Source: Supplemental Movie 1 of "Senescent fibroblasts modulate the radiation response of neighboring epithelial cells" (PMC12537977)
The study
The authors grow human bronchial epithelial cells and fibroblasts alone or together, in flat culture, in transwells and in matrix-free 3D culture, irradiate them, and measure senescence, cell death and gene expression.

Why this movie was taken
It documents the 3D co-culture method. About 2000 HBEC epithelial cells (HBEC3-KT, unlabelled) and 250 HS-5 fibroblasts were plated together per well; the paper's 3D cultures use ultra-low attachment 96-well plates. The fibroblasts express cyan fluorescent protein (CFP), displayed in green. No irradiation is mentioned for this movie. It is a single view, with phase contrast overlaid with the CFP signal; the blue-cyan patches in some frames are not explained. Recording began 1–2 h after plating, once the cells had settled. The printed clock (days:hours:minutes:seconds) runs from 0 to 1 day 23 h 40 min, about 20 min per frame if frames are evenly spaced. No scale bar is given.

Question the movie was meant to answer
How do the two cell types arrange themselves during the first two days after plating, and where are the labelled fibroblasts relative to the other cells?

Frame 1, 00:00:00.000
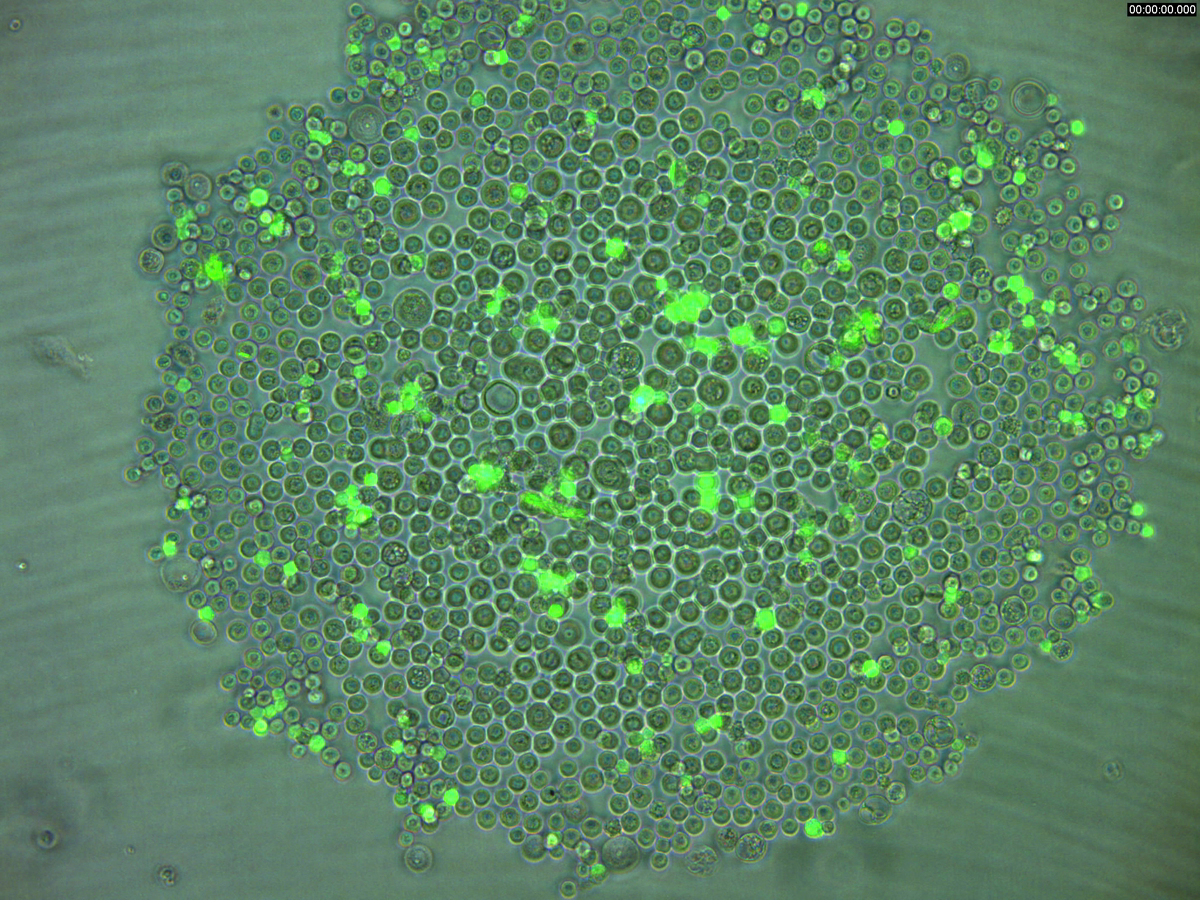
This well holds a mixed suspension of two cell types that must build a tissue without a surface to grip: about 2000 unlabelled HBEC3-KT bronchial epithelial cells and 250 HS-5 fibroblasts marked by CFP. If this is the ultra-low attachment plate used for the paper's 3D cultures, integrins have little to hold, so the cells can adhere mainly to one another. In other spheroid systems, loose integrin and matrix contacts come first, then cadherin junctions and actomyosin tension compact the aggregate. Epithelial cells typically rely on E-cadherin and fibroblasts on N-cadherin, and such differences in adhesion and cortical tension can sort mixed cells. The movie tests whether these two do so, and where the fibroblasts end up.

One to two hours after plating, gravity has gathered the cells into a broad, loose raft, mostly one cell deep, but they have not yet formed a tissue. The epithelial cells remain round and individually outlined, with gaps between many of them; the flattened contacts in the crowded centre could be simple packing or early adhesion. The fibroblasts are scattered from centre to rim, singly and in small clumps that may have survived dissociation or formed while settling. A few swollen, pale or granular cells are probably dying after handling.

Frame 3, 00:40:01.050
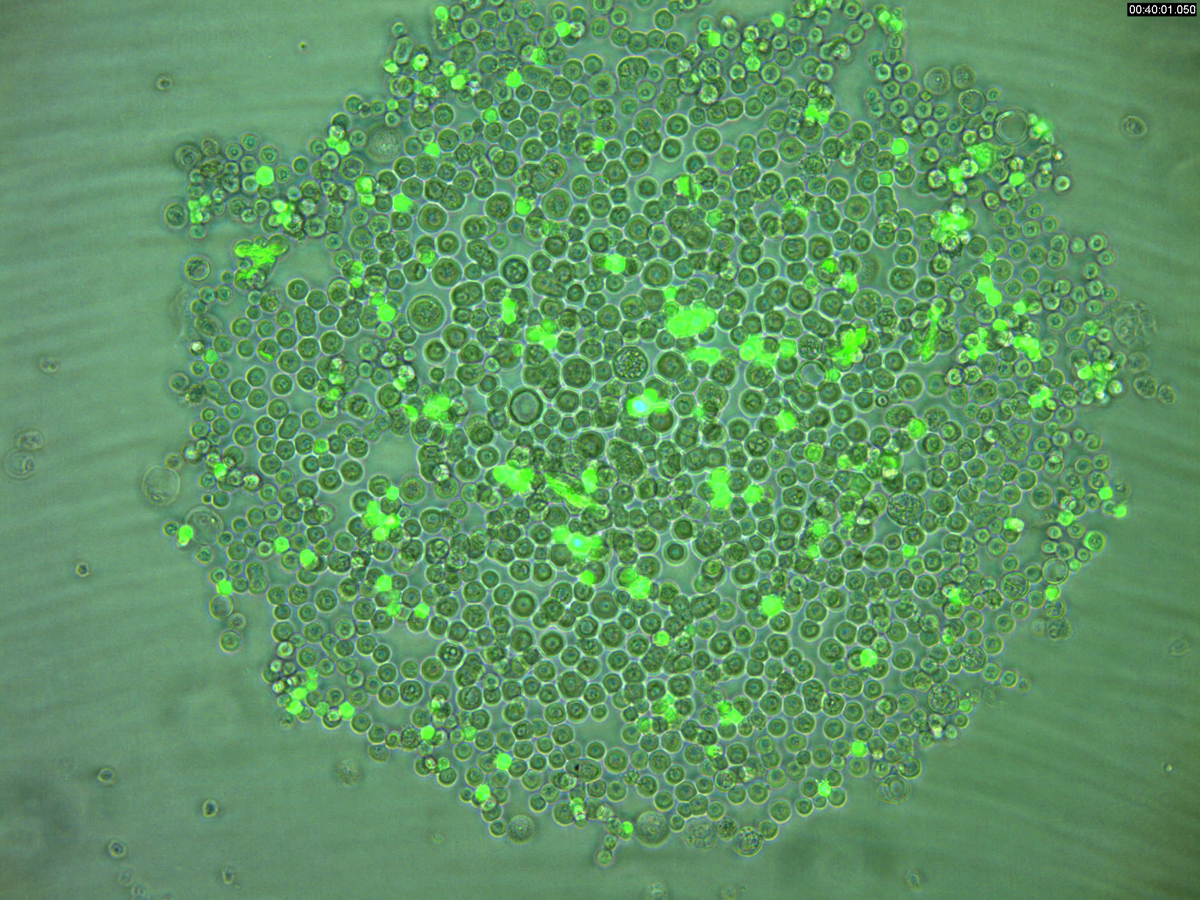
The cells are beginning to hold on to one another, and the raft is changing from a settled layer into a weakly cohesive sheet. Its rim has drawn in slightly while holes have opened inside it, the clearest beside a fibroblast clump near the edge and others among the epithelial cells, and the outline has become more notched. Gravity or rolling down a curved well floor could narrow the raft, but would be expected to close gaps. Local clustering that opens them suggests that neighbours have started to adhere and pull, probably through early cadherin contacts and cortical actomyosin, though fluid drift could contribute. Some epithelial cells now overlap, so the layer is starting to pile up in places.

The fibroblasts have not sorted: most clumps keep their places among the same neighbours from centre to rim. A few change shape or orientation, including the clump beside the hole, which may reflect protrusion or passive pulling. Most epithelial cells still have separate outlines, so compaction has barely begun.

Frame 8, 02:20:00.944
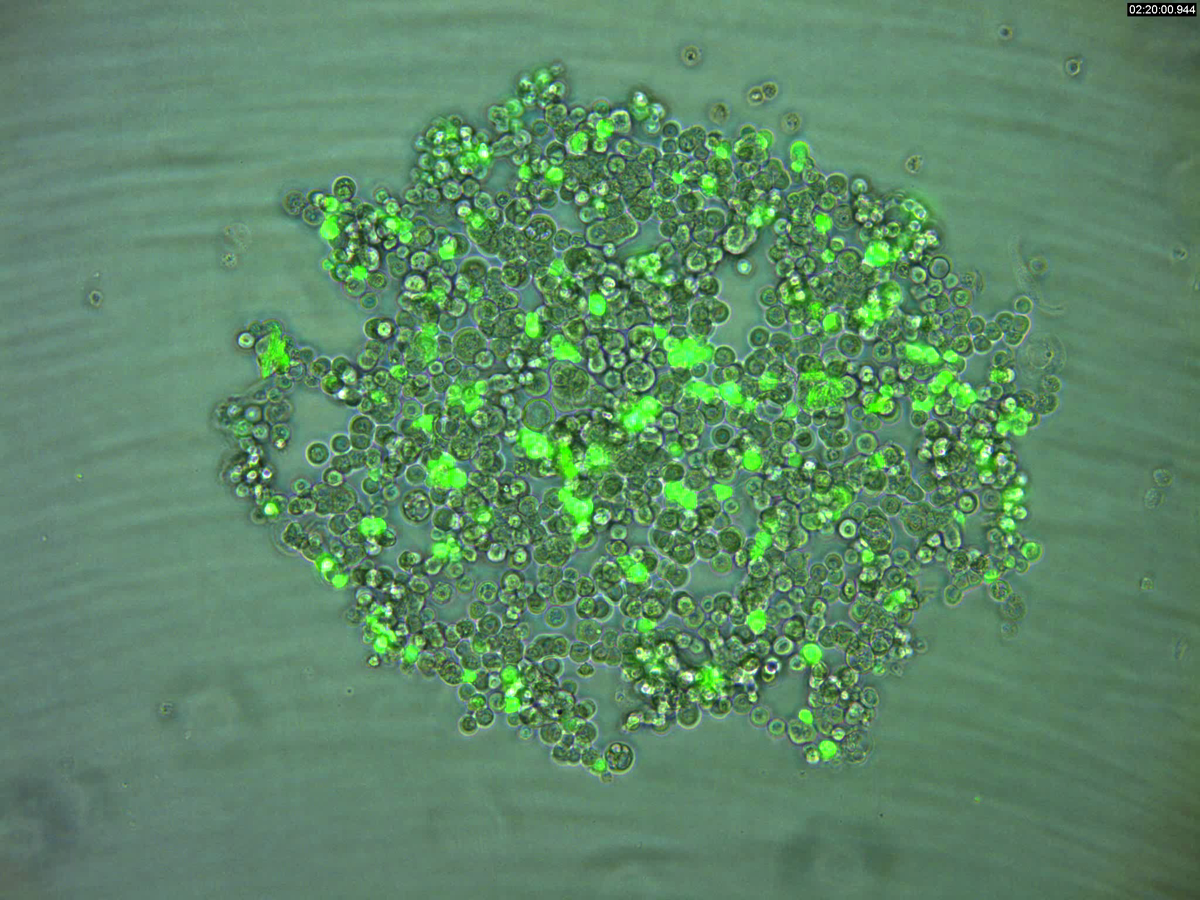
The raft is now contracting as a cohesive sheet, with many small clusters gathering inside it. Over 100 minutes its rim moves steadily inward and its footprint falls by about 35%, while gaps widen, rim holes open into deep bays and cells heap into overlapping mounds. Simple settling would not readily leave such bays and cell-lined strands, so this strengthens the case for adhesion under tension. Probably, new cadherin contacts let cortical actomyosin pull neighbours together, and with little grip on the floor, cells climb over one another rather than spread. Many cells remain round, so tight compaction is still ahead.

The fibroblasts are still spread from centre to rim, with no global sorting. Near the centre, though, neighbouring clumps link through an elongated fibroblast, the chain shortens, and it then meets the clump beside it. This could reflect active fibroblast pulling, or transport by the contracting epithelial cells; CFP marks cell identity, not force.

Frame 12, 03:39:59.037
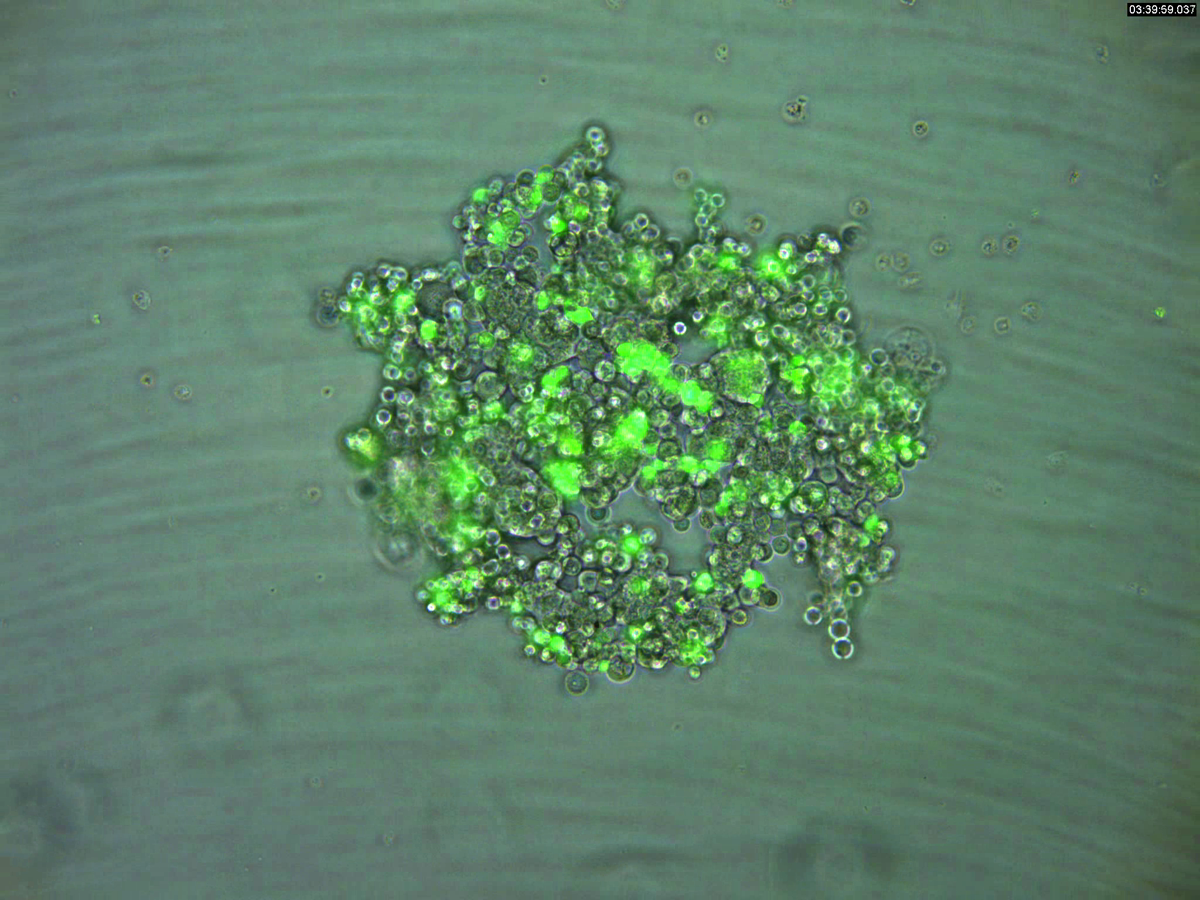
The raft is now pulling itself from a sheet into a thicker, three-dimensional aggregate, and shrinking proportionally faster than before: its footprint falls by roughly 40% in 80 minutes, against about 35% in the previous 100. Small gaps close as cells crowd and overlap, and parts of the rim go out of focus, first at the top and then at the left edge, so the margin is probably lifting or folding. Local mounds gain smoother outlines with less distinct cells inside, as expected if junctions and cortical tension are strengthening. Contraction is uneven: smaller gaps give way to a large, irregular opening below the centre, probably where tension between neighbouring clusters exceeds weak adhesion. A few cells trail as a string at the rim, and others remain loose outside.

The fibroblasts join locally rather than sorting globally. Two central clumps become one continuous band and the nearby chain shortens further, yet CFP-marked cells persist from centre to rim. Fibroblast adhesion could cause this, but crowding by the shrinking raft would also bring clumps together.

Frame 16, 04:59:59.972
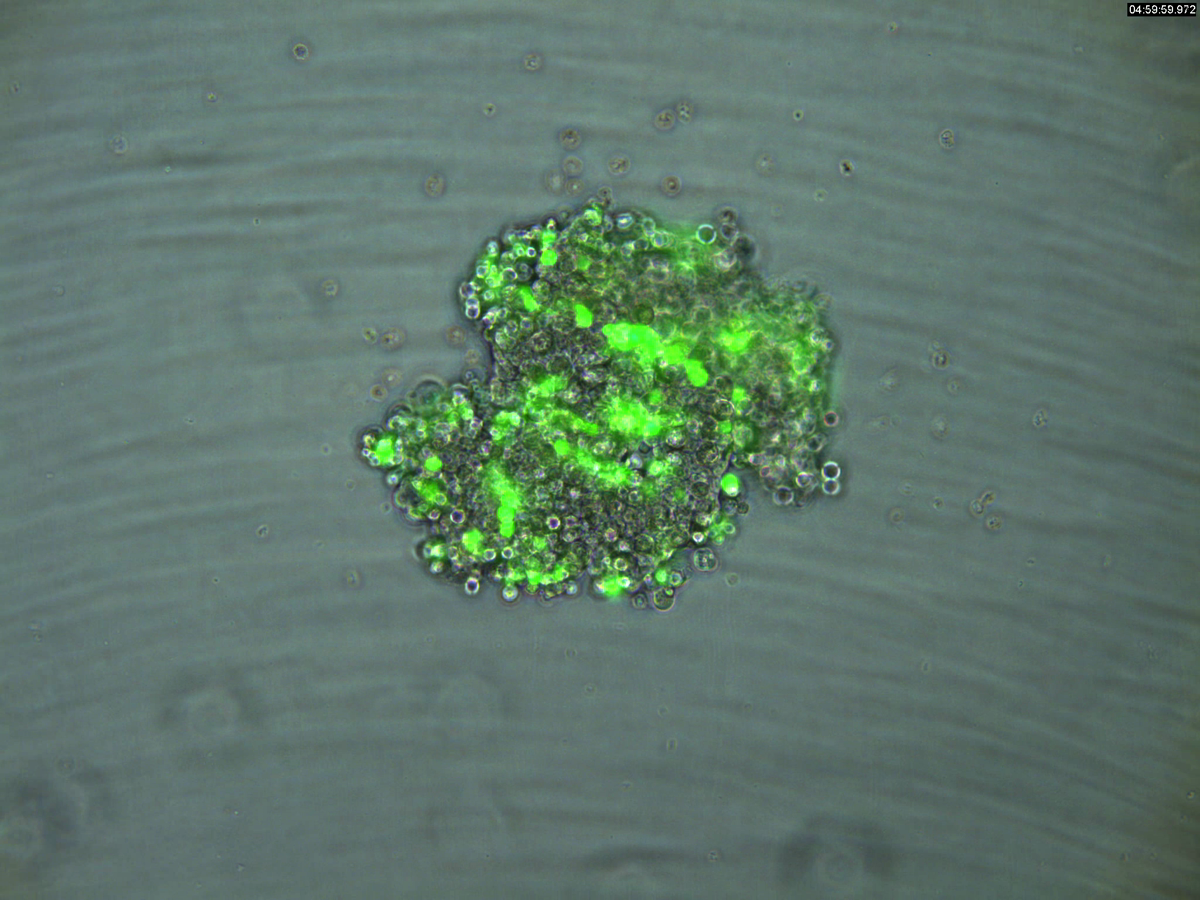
The aggregate is closing its internal gaps and becoming a continuous, multilayered mass. Its footprint falls by roughly another third, mostly in the first 40 minutes, then more slowly, as expected if crowded, thicker tissue resists further contraction. The large opening below the centre shrinks steadily and seals, so the cells around it stayed connected, and local tension did not tear the sheet apart. Finger-like lobes at the upper rim also merge, and epithelial outlines blur into dense, granular areas, consistent with stacking and strengthening junctions. Two deep notches persist on opposite sides, and the flank beyond them is out of focus, so that part has probably lifted or folded over.

Fibroblasts remain from centre to rim, but several central clumps now form elongated bands running roughly between the notches. Fibroblasts may be adhering and aligning under tension, or the infolding epithelial mass may be squeezing them into lines. With cells overlapping, this projected view cannot show whether they lie inside or on the surface.

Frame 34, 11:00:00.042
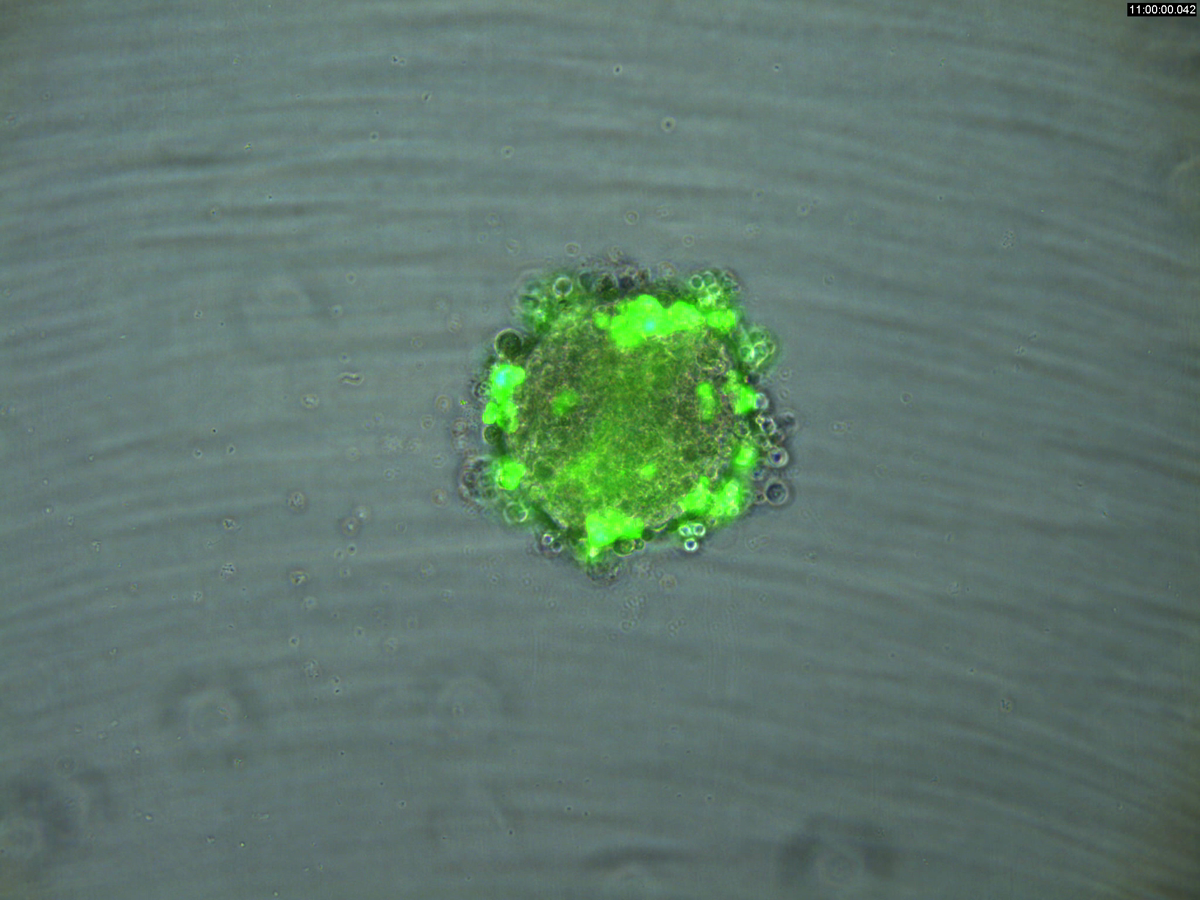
The aggregate is rounding into a compact spheroid, and the two cell types are beginning to separate. The folded flank is drawn in within the first hour, the opposite notch flattens over the next two or three, and the footprint falls by about 40–45% overall, mostly before 7 h, levelling off by about 9 h. Rounding by a cohesive mass fits actomyosin tension minimising its surface. Epithelial outlines merge into a dense, finely granular core with a sharp edge, probably as junctions strengthen, while round, loosely attached cells, some swollen, remain outside; these may be poorly adherent or dying.

The central fibroblast bands were transient. The large upper clump stays together and shifts to the core's edge, and other CFP-bright clumps line the rim. This suggests sorting, perhaps because the epithelium coheres more strongly, although core contraction could also leave rim fibroblasts outside. Greater epithelial cohesion cannot be assumed: in tumour spheroids, cancer-associated fibroblasts often have the higher surface tension and gather in the core (PMC13684131). Other central clumps blur into a diffuse CFP haze, probably fibroblasts out of focus, so some may be buried within the core or lie on its upper or lower surface.

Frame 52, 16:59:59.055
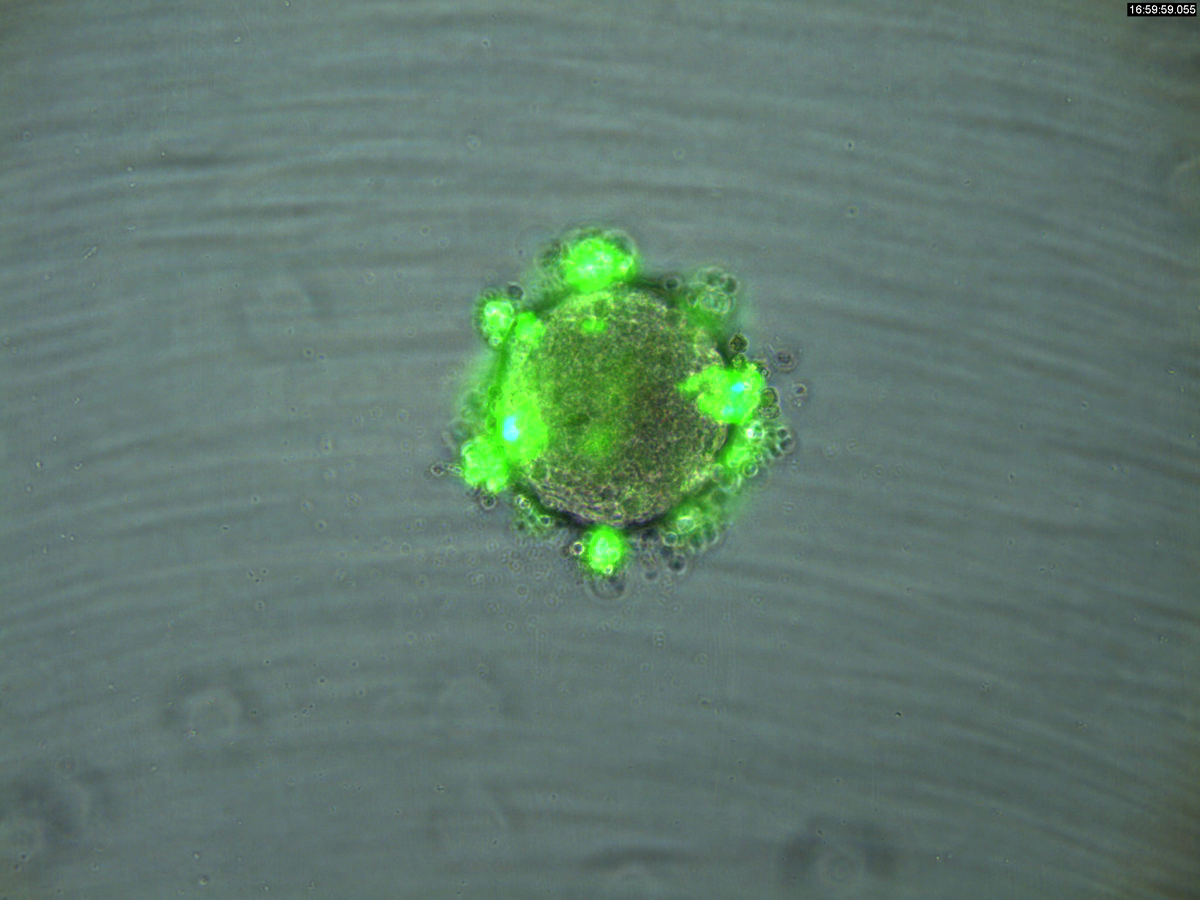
The epithelial core has nearly finished compacting and now behaves as a smooth, tense ball, while the fibroblasts gather into separate knobs on its outside. The core's footprint hardly changes over these six hours, but its edge becomes rounder and sharper, as expected when surface tension dominates and crowding resists further shrinkage. Most discrete CFP spots over the core disappear and its haze weakens, while rim clumps round up and protrude, which strengthens the case for sorting. Because the clumps bead rather than spread as a layer, fibroblasts probably bind one another more strongly than they bind epithelium. Faint CFP over the core still leaves some fibroblasts inside, above or below it.

Several rim clumps shift clockwise together, mostly after about 15 h: the large upper clump reaches the right flank as CFP brightens along the left. The whole spheroid has probably turned or rolled, passively or through cell traction, so some apparent sorting could be a changed view. Independent fibroblast migration would explain the shared direction less well.

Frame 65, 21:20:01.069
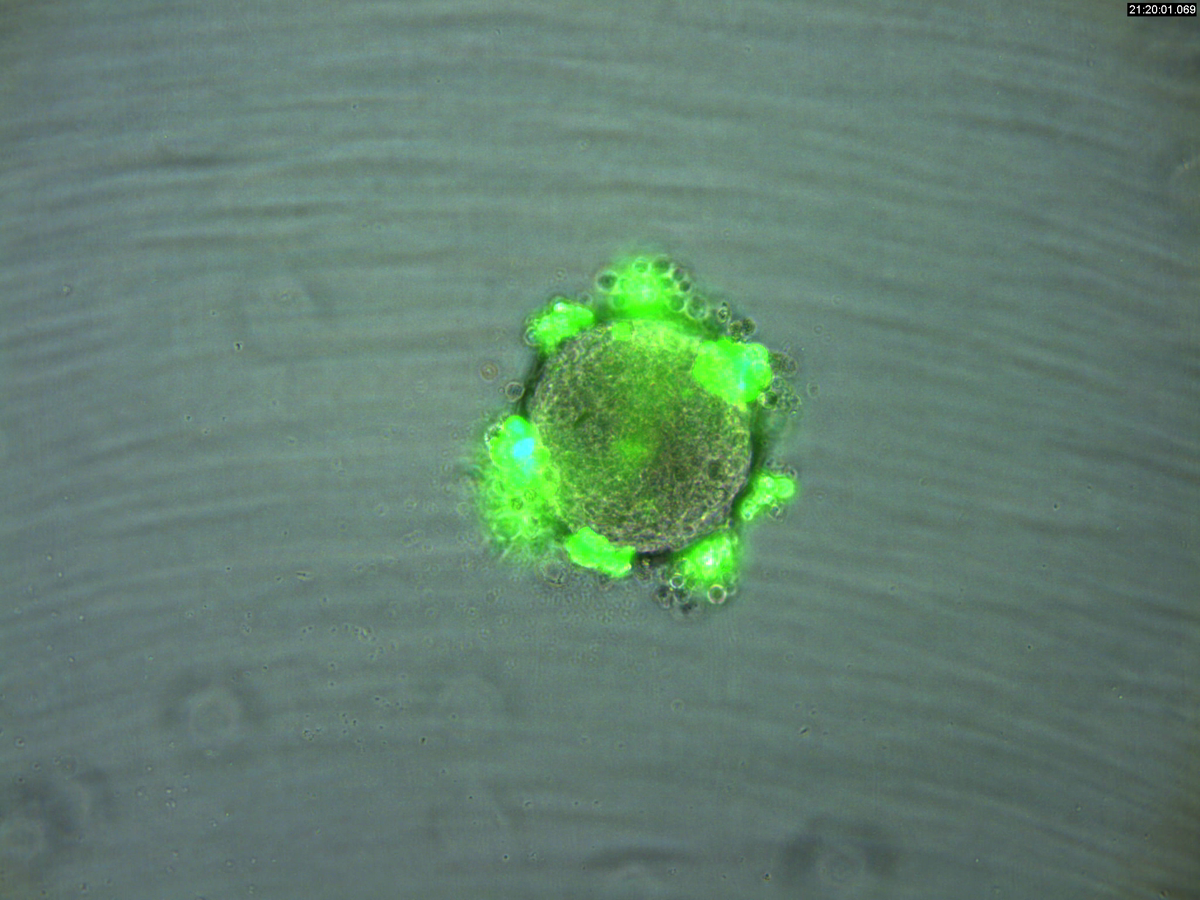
The epithelial core has reached a near-steady size, while the fibroblasts on its surface keep merging and shifting. The core's diameter is essentially unchanged over these four hours, so its cohesion and cortical tension probably now balance resistance from tightly packed cells. On the left flank, the long fibroblast band and its neighbouring knob draw together into one large clump by about 19 h, as expected if fibroblasts prefer one another to epithelium. Seven or so clumps remain separate, though, perhaps because the core keeps them apart.

The clockwise turn continues only until 18–19 h. The large right clump then moves back up the flank, leaving a small neighbour behind, while several other clumps barely shift. Simple in-plane rotation cannot explain this. CFP spots over the core also drift upward late on, so the spheroid has probably tilted, though the right clump may also be crawling. The persisting central spot shows that some fibroblasts remain within, above or below the core, so sorting may be incomplete.

